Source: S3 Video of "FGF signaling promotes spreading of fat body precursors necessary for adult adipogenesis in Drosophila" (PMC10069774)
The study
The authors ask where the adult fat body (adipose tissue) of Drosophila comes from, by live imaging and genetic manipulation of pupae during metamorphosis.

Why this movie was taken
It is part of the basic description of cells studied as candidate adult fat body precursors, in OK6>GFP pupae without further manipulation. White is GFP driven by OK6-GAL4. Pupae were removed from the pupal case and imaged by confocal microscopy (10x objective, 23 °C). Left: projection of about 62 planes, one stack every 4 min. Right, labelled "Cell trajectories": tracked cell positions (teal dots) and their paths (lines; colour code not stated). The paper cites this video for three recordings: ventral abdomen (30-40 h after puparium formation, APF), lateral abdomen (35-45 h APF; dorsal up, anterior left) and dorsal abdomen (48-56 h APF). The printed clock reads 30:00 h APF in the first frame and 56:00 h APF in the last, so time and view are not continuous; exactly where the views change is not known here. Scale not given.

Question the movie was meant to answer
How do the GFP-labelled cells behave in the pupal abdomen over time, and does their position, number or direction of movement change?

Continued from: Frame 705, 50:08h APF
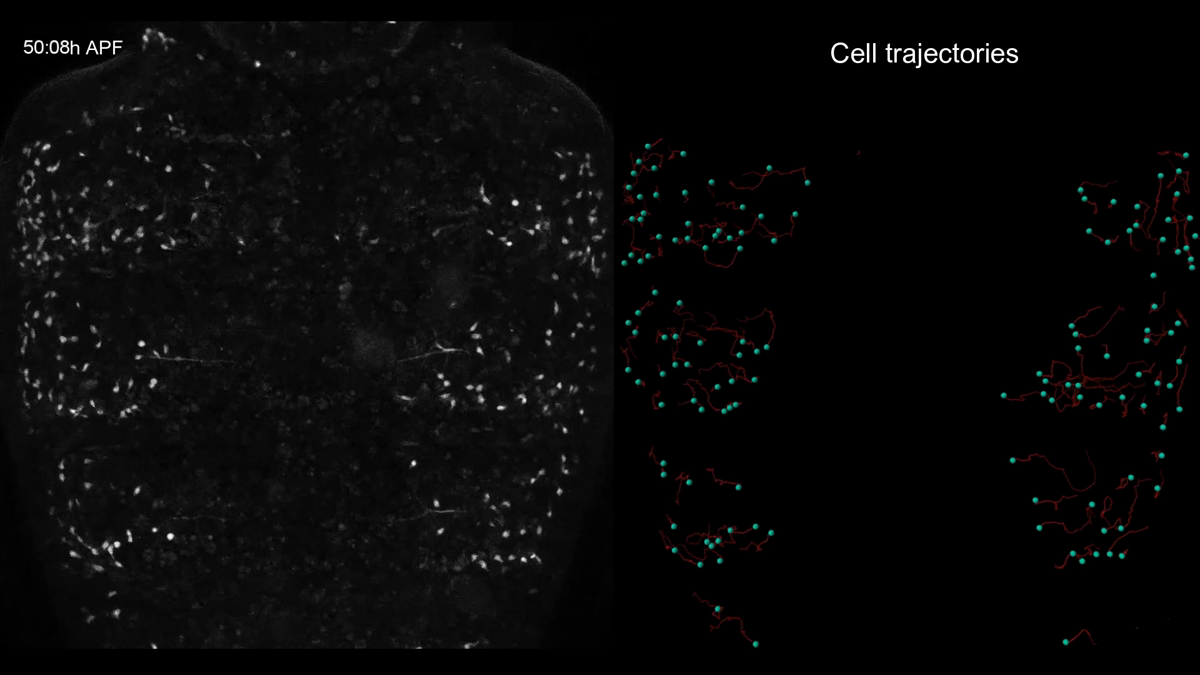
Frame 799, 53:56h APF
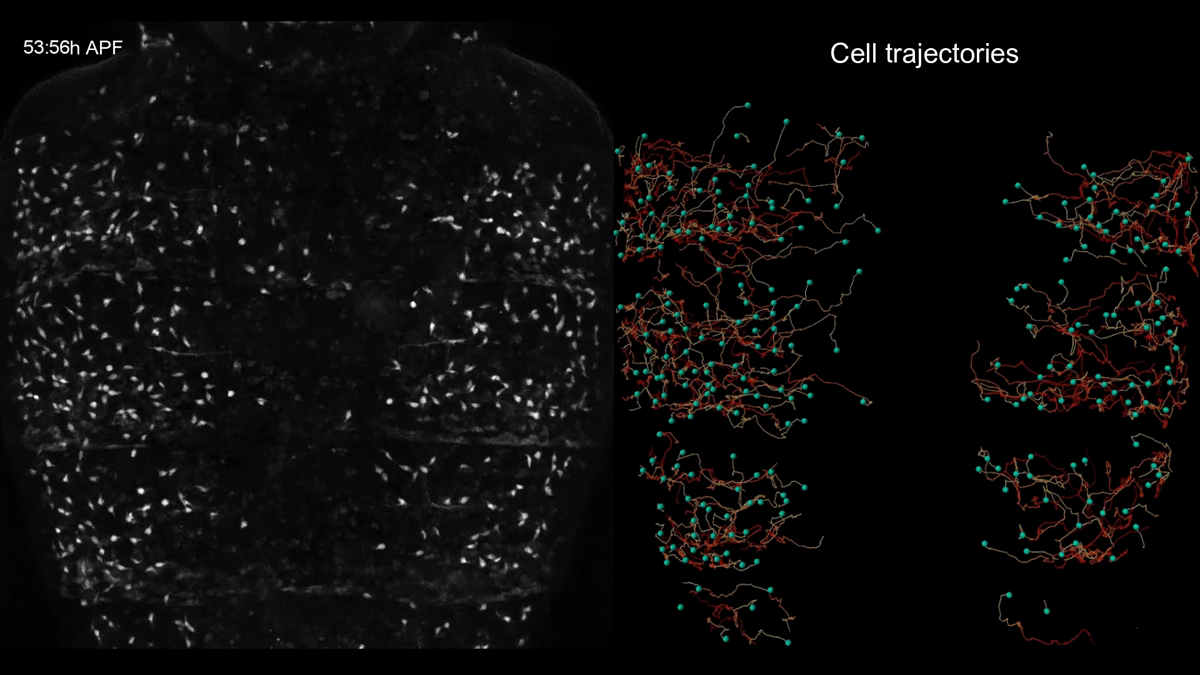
The precursors fill both dorsal flanks and, at one level, probably reach the dorsal midline. From about 52:24, GFP cells leave the left-hand flank near the border between the first and second groups and extend inward as a loose string. By 53:56 about eight lie along it, the furthest at the midline or just beyond. From about 52:50 a single cell crosses from the opposite side toward the same place. Most are untracked, which is why no track crosses. They have the size and elongated form of tracked precursors and move in from the flank, so they are probably precursors, though identity is unproven.

Elsewhere the fronts stall. One second-group leader comes close to the midline by 52:44, then gains almost nothing to 53:56, while the opposing leader retreats slightly. The midline is thus reachable but not everywhere attractive or permissive. The probable nerve fibres keep their positions, again favouring crawling over tissue flow.

GFP cells on the flanks increase clearly, most in the posterior groups. Division contributes: isolated cells round up and split at about 50:55, 51:40 and 52:05. Inflow probably adds more.

Faint transverse bands strengthen from about 51:28 behind the crowded posterior rows, probably at segment borders. Tracks rarely cross the one between the second and third groups, but several pass between the first and second, so any barrier is leaky.

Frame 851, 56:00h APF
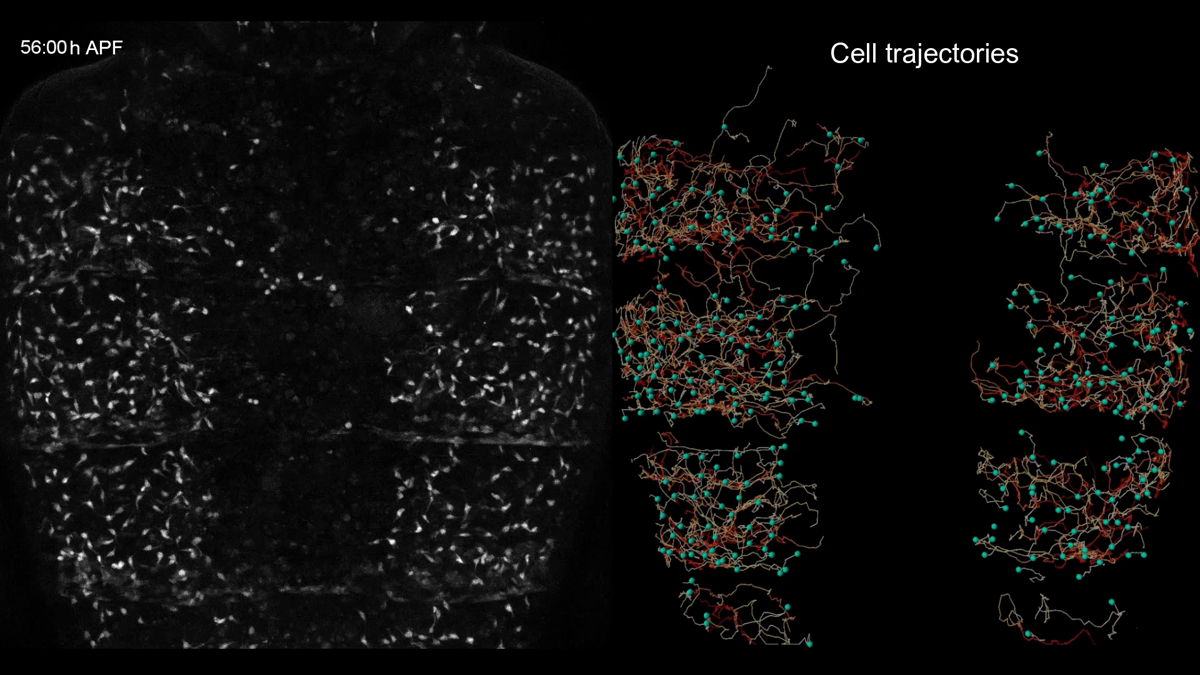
The precursors finish the recording by filling in their segments, while the dorsal midline is bridged at only one level. Between the first and second groups, the string of GFP cells reaches across the midline by about 54:20, with about ten cells. They then mostly become rounded and hardly move to 56:00, while flank cells keep shifting. Arrival thus seems to end migration here; contact with cells from the other side, a stop signal or midline tissue could cause it.

Elsewhere on both flanks, sparse patches fill in and the crowded posterior rows stand out less, most clearly in the second and third groups, leaving separate, mostly elongated cells at more even spacing. These fronts gain almost nothing: the closest left-hand leader jitters in place, and another from the same group turns back. Contact repulsion could produce such spacing, but would not by itself keep cells out of the open midline. Division still adds cells, for example two pairs forming at about 55:55.

The bands sharpen into thin transverse lines, as expected of segment borders, though new muscle is not excluded. Some cells travel along the one between the second and third groups, and still no track clearly crosses it.

Together, the three views support active ventral-to-dorsal spread, proliferation on the way and segmental guidance, not a dorsal midline source. At 56 h no continuous fat sheet has formed.

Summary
Candidate adult fat precursors behave as separate, crawling mesenchymal cells that divide as they travel and change migration mode over time. On the ventral abdomen, they begin at 30:00 as a branched meshwork and converge on the midline by 32:20. They then round up and pack until about 33:28 while some leave along segmentally spaced rows. From about 34:40 to 36:04, dispersal overtakes packing, and by 37:28 to 40:00 the cells form a ladder of rows and flank columns.

The separate lateral recording shows cells climbing dorsally from the ventral margin in four columns (35:00 to 39:44), partly filling the gaps between them by about 42:20, and sending scattered leaders about 200 µm higher by 45:00. In the dorsal recording, cells fill both flanks from 48 to 56 h. At one level, between the first and second groups, a string of GFP cells reaches the midline around 54 h and stops; elsewhere the midline stays open.

Crawling with time-dependent guidance, plus contact repulsion, probably explains this; the cues are unseen. No continuous fat tissue has formed by 56:00; in a companion movie, precursors are joined and fusing at 72 to 82 h.

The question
The movie answers this well for position and direction. Ventral cells converge, then disperse outward (30:00 against 37:28), and lateral cells move net dorsally, as the accumulated paths at 45:00 show. At 56:00, both dorsal flanks are populated. No tracked cell has crossed the midline, but untracked GFP cells, probably precursors, bridge it at one level. Ventral-to-dorsal spread is well supported, although the views are separate recordings, 45 to 48 h is unseen, and no cell is followed throughout.

Number also rises. In all three views, single cells round up and become two (for example at 33:10 ventrally, 39:24 laterally and 48:48 dorsally). The companion movie of the same ventral pupa marks about 130 divisions from 30 to 36 h, while tracked cells rise from about 217 to 384. Inflow, brightening GFP and incomplete tracking also affect the counts, so the share due to division on the lateral and dorsal flanks is not known. Fat identity is not tested; a companion recording from 15 to 25 h supports entry from the anterior end of the abdomen.

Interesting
1. Ventral precursors reverse from convergence to dispersal between about 32 and 36 h, and later leave nearly empty the areas beside the midline, although tracks show they can cross them. The reversal is clear; a timed change in cue or responsiveness is a guess. Blocking ecdysone receptor or candidate guidance receptors only in these cells, with timed Gal80ts control, would test it.

2. Precursors crowd with sharp posterior edges at segmental levels (ventral second row; dorsal rows before the bands at 56:00). The pattern is convincing; a segment-border barrier is moderately likely, and leaky. Imaging the cells with an Engrailed or muscle marker, then disrupting borders or ablating motor nerves, would separate the candidate guides.

3. At the dorsal midline between the first and second groups, GFP cells arriving from about 52:24 mostly round up and almost stop from about 54:20, while other fronts stall short of the midline. Arrival and arrest are clear; the cells' identity and the cause are not. Contact with cells from the other side, or a local stop signal, is possible. Imaging beyond 56 h, with photoconversion of one flank and a blood-cell marker, would show whether these are flank precursors and whether the remaining gap closes.

